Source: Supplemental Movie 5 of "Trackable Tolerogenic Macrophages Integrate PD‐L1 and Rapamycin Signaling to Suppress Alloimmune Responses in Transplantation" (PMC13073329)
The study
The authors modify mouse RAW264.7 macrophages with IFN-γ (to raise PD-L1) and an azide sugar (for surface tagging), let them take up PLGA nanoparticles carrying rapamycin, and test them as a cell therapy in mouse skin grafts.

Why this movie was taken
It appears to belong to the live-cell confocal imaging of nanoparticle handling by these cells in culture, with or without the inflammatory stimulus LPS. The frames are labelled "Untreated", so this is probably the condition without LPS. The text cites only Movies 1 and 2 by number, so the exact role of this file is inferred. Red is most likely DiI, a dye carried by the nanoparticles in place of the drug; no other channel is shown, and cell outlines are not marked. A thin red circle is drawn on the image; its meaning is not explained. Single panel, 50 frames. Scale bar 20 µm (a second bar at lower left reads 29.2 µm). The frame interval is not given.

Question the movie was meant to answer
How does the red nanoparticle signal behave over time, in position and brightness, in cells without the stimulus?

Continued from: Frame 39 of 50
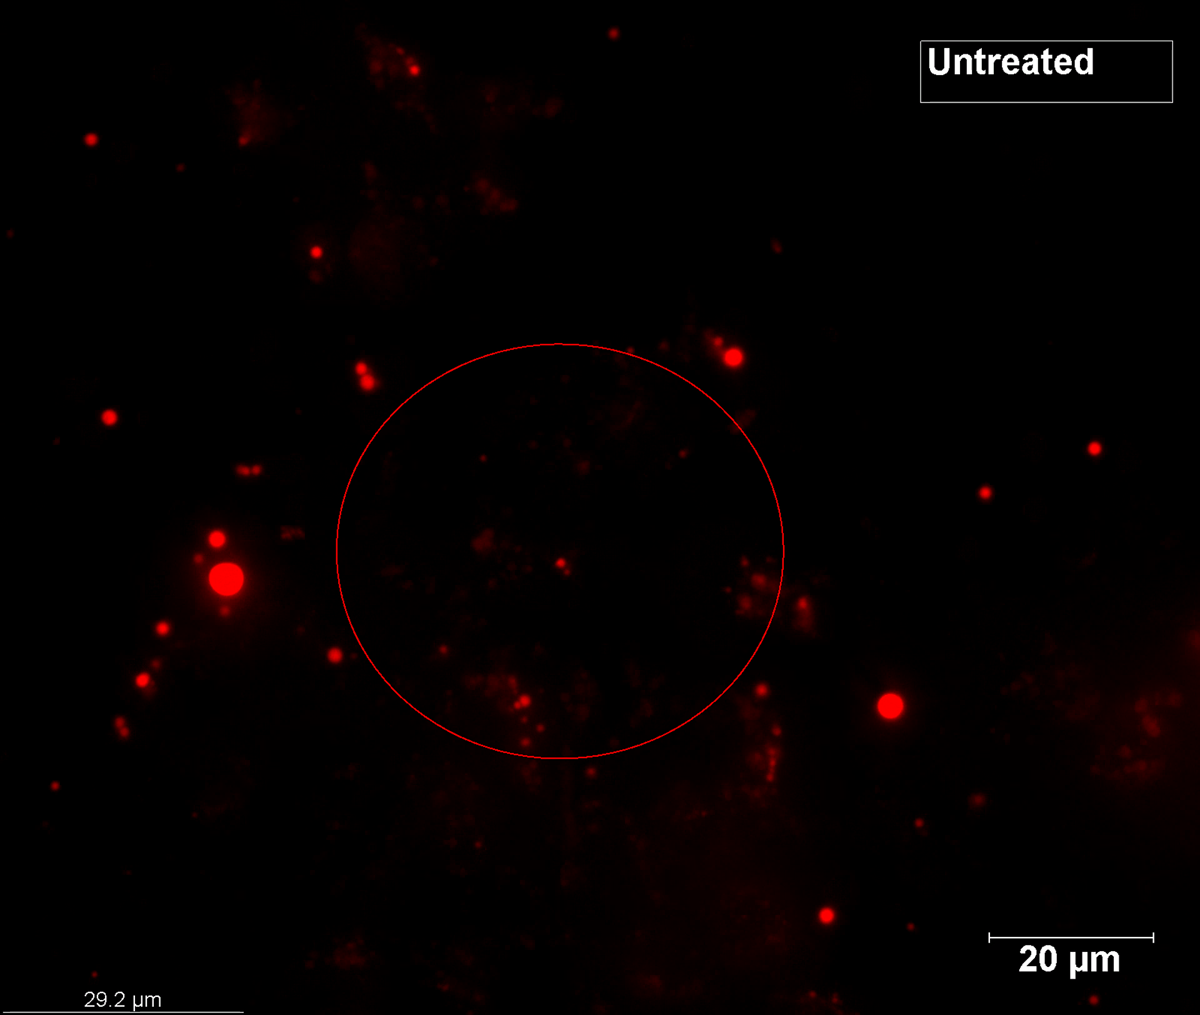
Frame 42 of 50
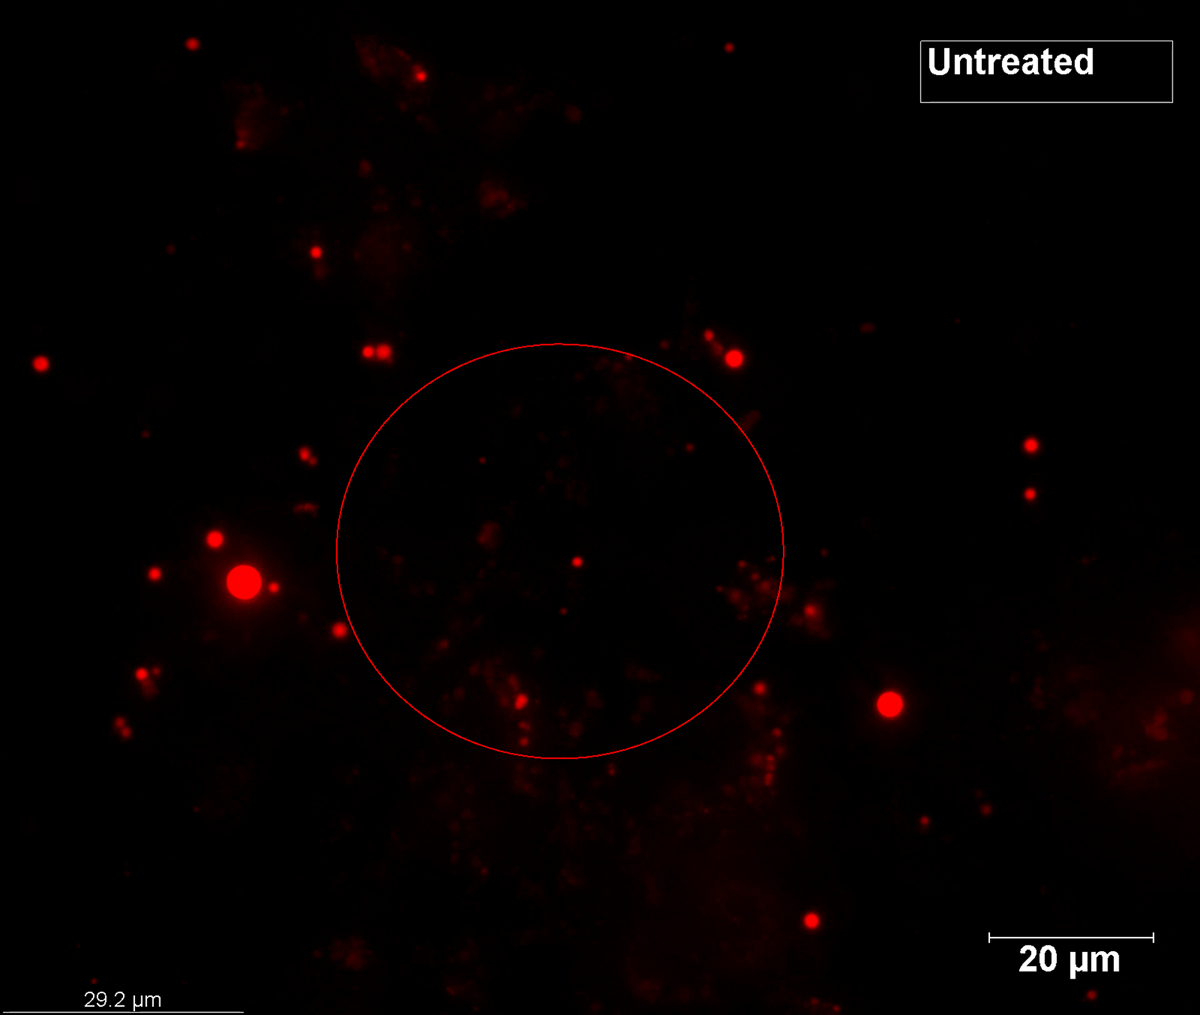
The upper group's flattened macrophage extends again, and its large, weakly labelled body moves about 3 µm outward with the cell. The elongated macrophage's nuclei move just over 1 µm outward and the bright punctum behind them keeps pace at 1 µm or so. That punctum lies beside the nucleus, well behind any front, so its creep reports the moving cell body rather than an advancing edge.

Near the circle's centre the apparent vesicle meeting has undone itself: the faint punctum leaves the central one steadily, from about 1 to 6 µm, so they did not fuse. The central punctum then shifts about 2 µm, staying against the changing margin of its macrophage, so movement of that margin could carry it.

The loose PLGA still moves independently. Two isolated bodies converge from about 14 to 6 µm, while two near the upper cells both travel roughly 14–17 µm away in a similar direction. A local current there is possible, but a body nearby goes the opposite way, so no field-wide flow carries them. The second-largest stays parked. DiI release remains unsupported.

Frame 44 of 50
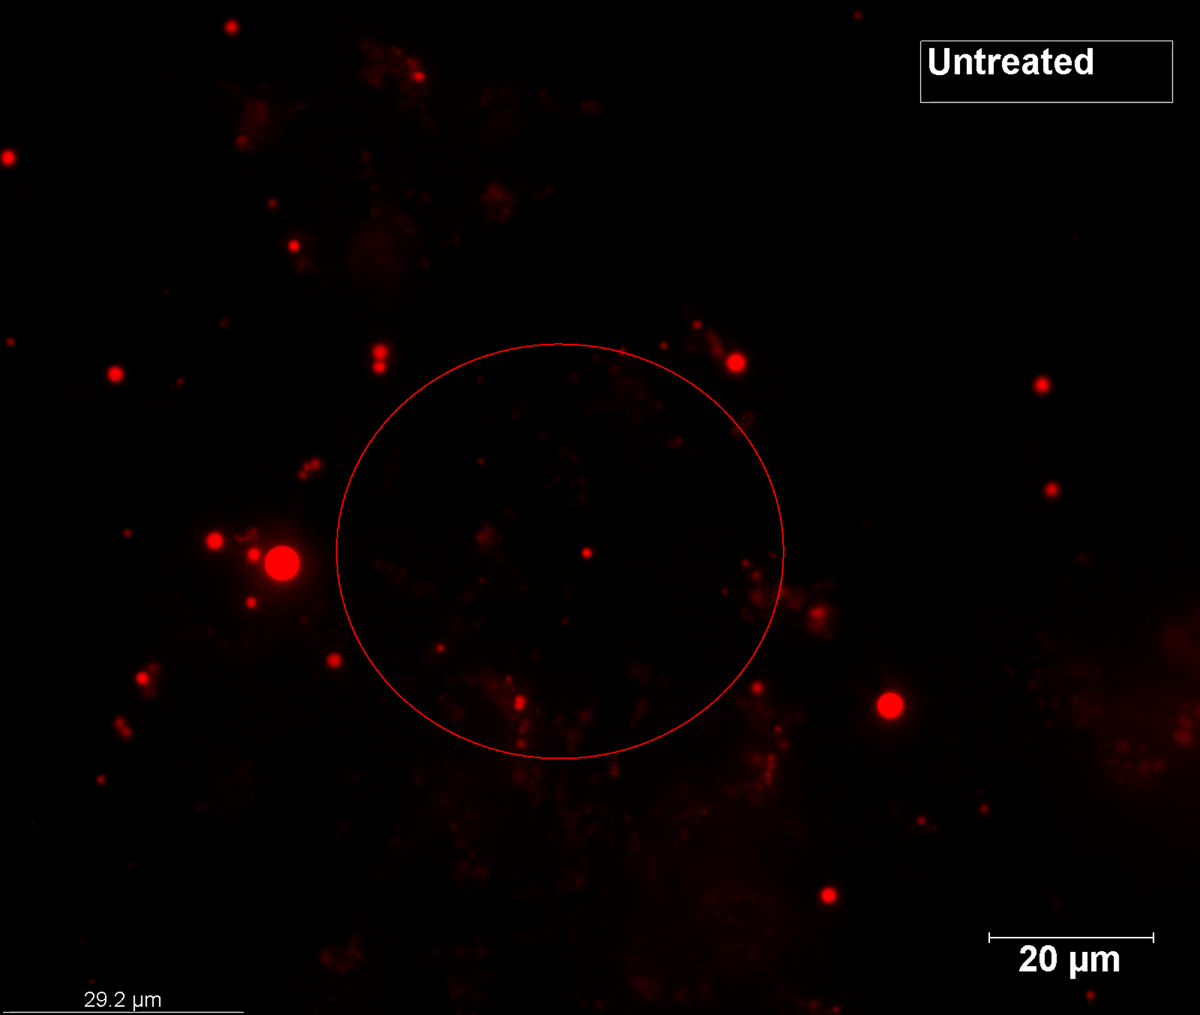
The elongated macrophage's body nearly stops, but its trailing cargo catches up. The nuclei move less than half a micrometre and the lead punctum about 1 µm, while the larger vesicles in the tapered rear move about 2–3 µm toward them. Several of the smallest puncta stay where they were. Retraction of the rear, motor transport toward the nucleus, or both could gather the larger vesicles.

In the upper group, a bright body moves nearly 3 µm in two like-directed steps, followed by faint companions. The transmitted-light view puts all of them in one rounded macrophage that shifts and begins to lift out of focus, so the moving cell carries them together. The adjacent patch belongs to another cell and stays put. The central punctum shifts about 1.5 µm with its cell margin.

Loose PLGA meets without bonding: the two isolated bodies that had converged to about 6 µm jump apart to roughly 13 µm in one frame. The largest sphere shifts just over 1 µm, then almost 5 µm away from its stationary neighbour, while a faint chain travels the opposite way, against any shared current. A doublet steps about 4 µm and largely reverses while turning at constant spacing. There is no general DiI loss.

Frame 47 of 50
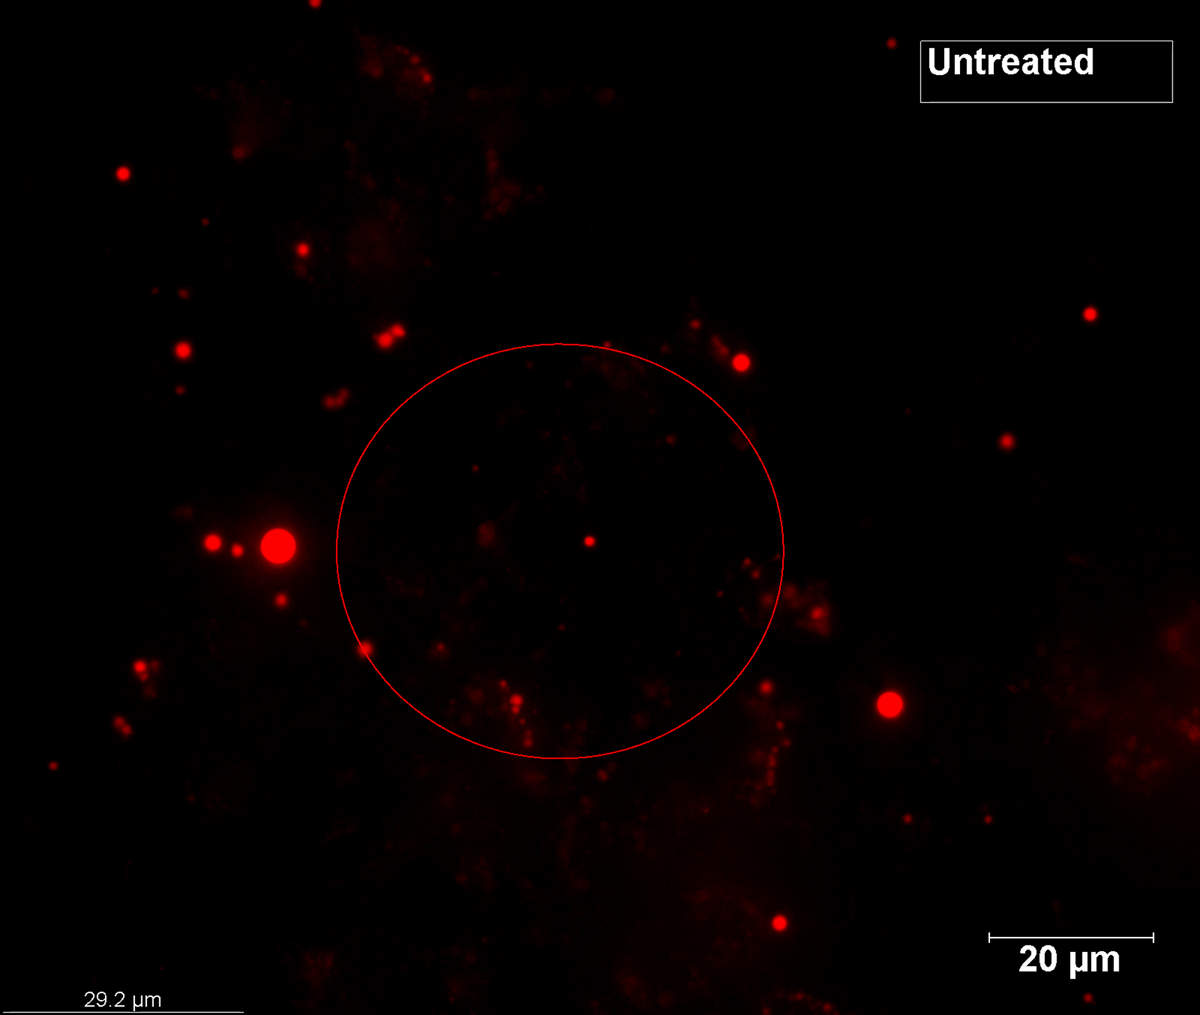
The elongated macrophage has stopped moving for now: its nuclei and lead DiI punctum stay in place for three frames. Its larger trailing vesicles continue about 1 µm toward the nuclei, so the cargo packs together, while small puncta remain spread through the thin tail. The pause is of the whole cell body, not the tethering of one vesicle.

In the upper group, the flattened macrophage again reaches outward, moving its large, weakly labelled body about 3 µm with it. A compact, hazy patch behind it becomes a longer row of distinct puncta as this cell stretches, though entry into focus may contribute. The central punctum moves about 1.5 µm, mostly in the first frame, then almost halts at its cell's margin.

The loose PLGA still meets without bonding. Two small bodies beside the largest sphere close from about 6 to 2.3 µm, stay close for two frames, then separate to about 8 µm. The sphere makes three steps of about 2 µm or less with reversals. The upper-edge body travels inward by about 14 µm, but others reverse or go the opposite way, so no field-wide current is acting. General DiI loss remains unsupported.

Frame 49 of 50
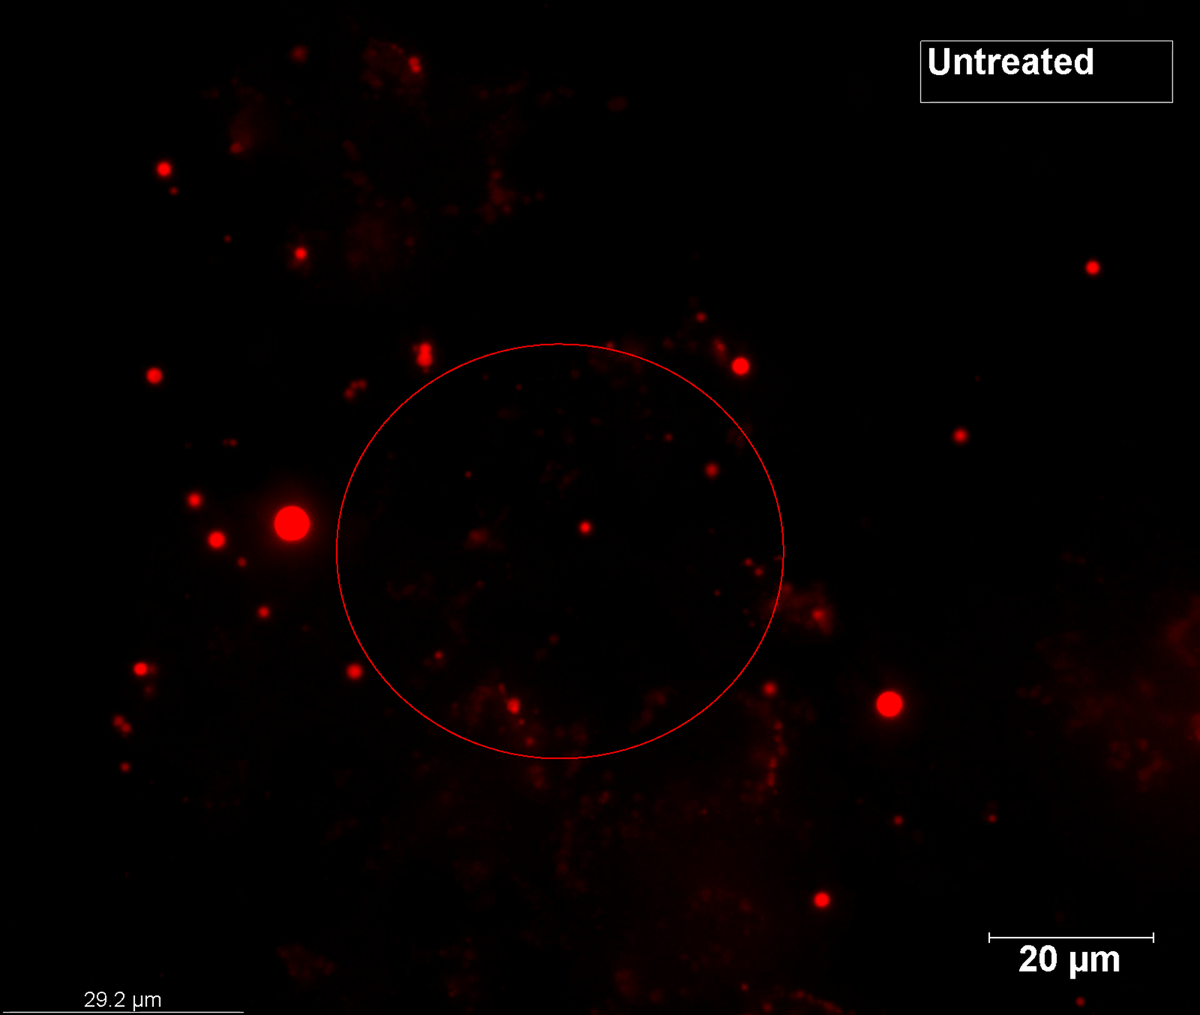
The elongated macrophage remains parked, its nuclei and lead punctum almost unmoved, while its trailing DiI vesicles pack closer behind the nuclei and blur together. Two or three small puncta keep their positions in the thin tail, as if held where the rear is still attached.

In the upper group, the spindle-shaped cell's bright punctum shifts about 2 µm inward and the row in the neighbouring flattened cell becomes less distinct; vesicle movement, cell shape change and defocus all remain possible. The central punctum moves less than 2 µm along its cell's margin, too little to identify motor transport.

The loose PLGA still diffuses: the largest sphere steps about 3 then 2 µm nearly at right angles while its bright neighbour barely moves, and the doublet steps roughly 4 µm twice, turning as a unit. The triplet looks compact, then reopens into three beads. The second-largest stays parked, supporting attachment.

A body appears in the circle's upper part and brightens. The transmitted-light view places it in the open gap between cells, so it is a loose particle entering focus. Whether it came from the cell junction where another body was lost earlier is unknown. There is no general DiI loss.

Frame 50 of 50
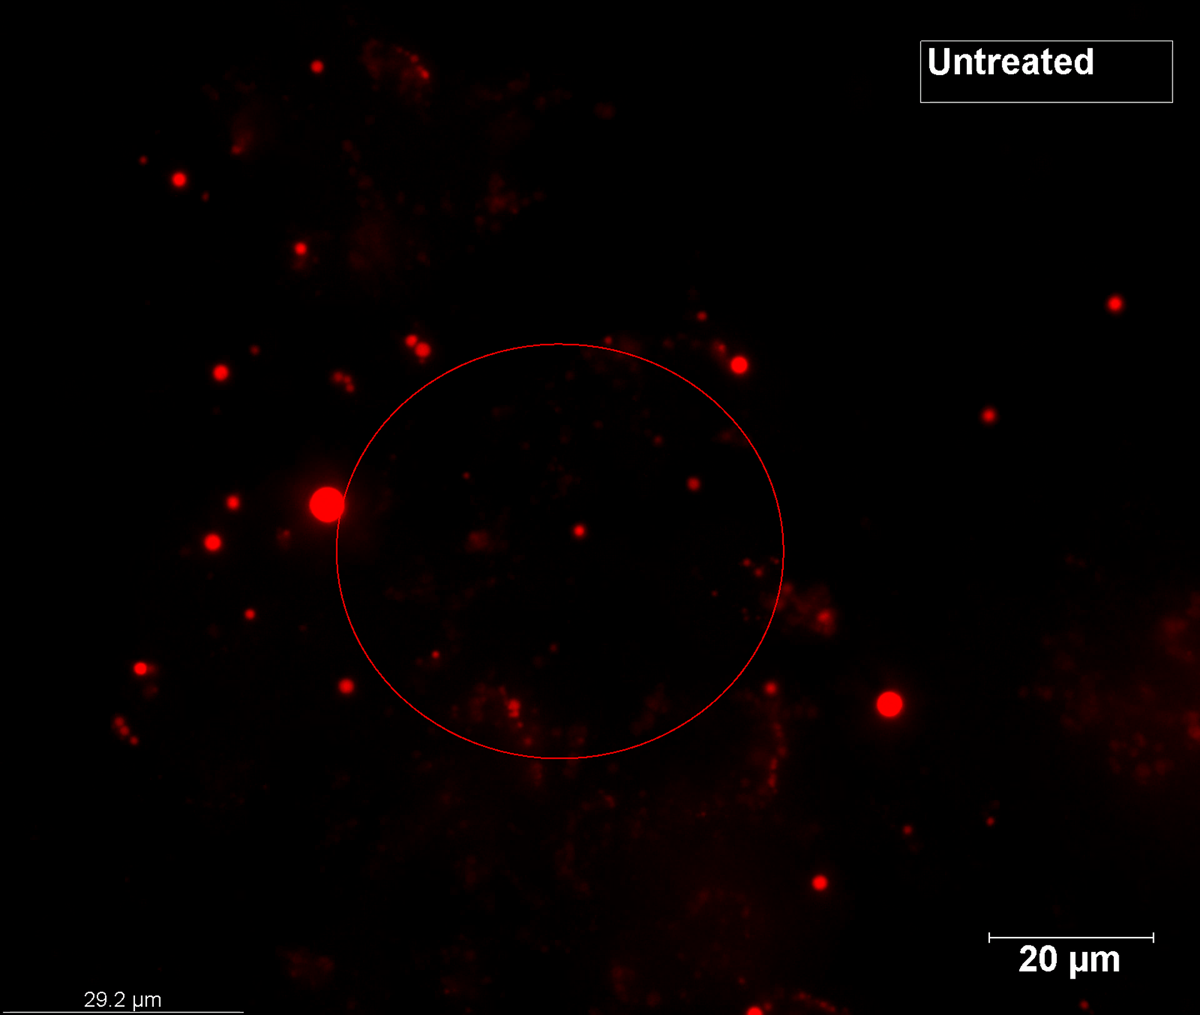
The macrophages, unstimulated as far as we can tell, end the movie still holding their DiI cargo, while loose PLGA keeps moving around them. The central and far-side puncta shift by less than 1 µm. In the upper group's spindle-shaped cell, one bright punctum gives way to a short row of dimmer ones, perhaps clustered vesicles separating or changing depth.

The largest sphere steps nearly 5 µm away from its stationary neighbour, reaching about 15 µm, so their repeated close approaches never became a bond. Several bodies nearby move the same way, but others move oppositely and the second-largest stays parked, so stage drift or a uniform current does not explain this. The doublet turns while remaining paired, and another bright body enters at the lower edge.

Across the movie, position changes far more than general brightness. Cell-associated cargo travels with its cells: the elongated macrophage has moved its nuclei about 18 µm, with most of its vesicles following, and the upper group has opened from a compact cluster into a star. The matching transmitted-light view supports uptake, but the unknown time interval leaves slow release open.

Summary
Macrophages engulf particles and hold them in endosomes and lysosomes, so PLGA-loaded cells could act as slow drug depots. In this probably LPS-free culture, DiI falls into two populations from frame 1: faint puncta, which the matching transmitted-light movie places within macrophage outlines, and bright round bodies up to about 4 µm across, probably oversized PLGA, loose in the medium or against cells. Haze lies mostly over rounded cells that are out of focus.

The cell-associated cargo travels with its cells. The upper group spreads from a compact cluster into a star: its outermost faint signal moves about 9 µm outward between frames 5 and 15 and about 22 µm by frame 49. At the circle's far side, an elongated cell, or tightly joined pair, moves its two nuclei about 18 µm outward by frame 50, fastest in frames 28–36. Its vesicles lag, then follow from about frame 30 and pack behind the nuclei by frame 50, leaving a few small puncta in the thin tail.

Loose bodies wander with reversals and independent headings. The largest sphere's mean squared displacement grows almost in proportion to elapsed frames, as diffusion predicts. It passes its stationary neighbour repeatedly without bonding and ends about 15 µm away. The second-largest parks in frames 8–16, wanders, then returns to the same spot at frame 28 and stays. More loose bodies arrive over time.

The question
The movie answers this partly. Position changes far more than brightness. Cell-associated signal stays with its cells even as they spread and move (compare frames 1, 18, 31, 42 and 50), whereas loose bodies travel many micrometres (frames 5–50). No general, sustained large fall in DiI appears; the upper group dims by about a tenth as it thins. Individual dimming, as in the circle's upper part (frames 18–24), is probably defocus.

Stable brightness does not prove drug retention: the brightest bodies are saturated and DiI may leave differently from rapamycin. DiI is known to be a stable PLGA label in model media (PMC8399891), which favours particles over leaked dye as the source of the puncta. The transmitted-light movie supports uptake, but motor transport and rates remain unresolved without a frame interval. The companion LPS movies show another field with different cell and particle loads, so an LPS effect needs counts over matched fields.

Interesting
1. *A moving macrophage tows its cargo (frames 1–50).* The nuclei go first, the rear thins, then most vesicles close up behind the nuclei while small puncta stay in the tail. The movement is clear; whether the small puncta are being shed is not. Test with membrane and lysosome labels and microtubule or myosin inhibitors.

2. *A particle parks twice at one spot (frames 8–16 and 28–50).* The two sites agree within about 0.3 µm, and visible contact with the elongated cell's margin in between did not capture it. A sticky patch on the dish or a fine tether is likely, but which is unknown. Test with cell-free dishes and a membrane marker.

3. *Many dark granules in cells carry little DiI.* About half show signal above their surroundings, compared with about a quarter expected by position alone, and a roughly 2 µm body in the upper group's flattened cell is far dimmer than loose bodies of similar size. Uneven loading, dye loss after uptake, or granules that are not PLGA could explain this. Confidence is low. Test with a dye bound to the polymer, followed from before uptake.

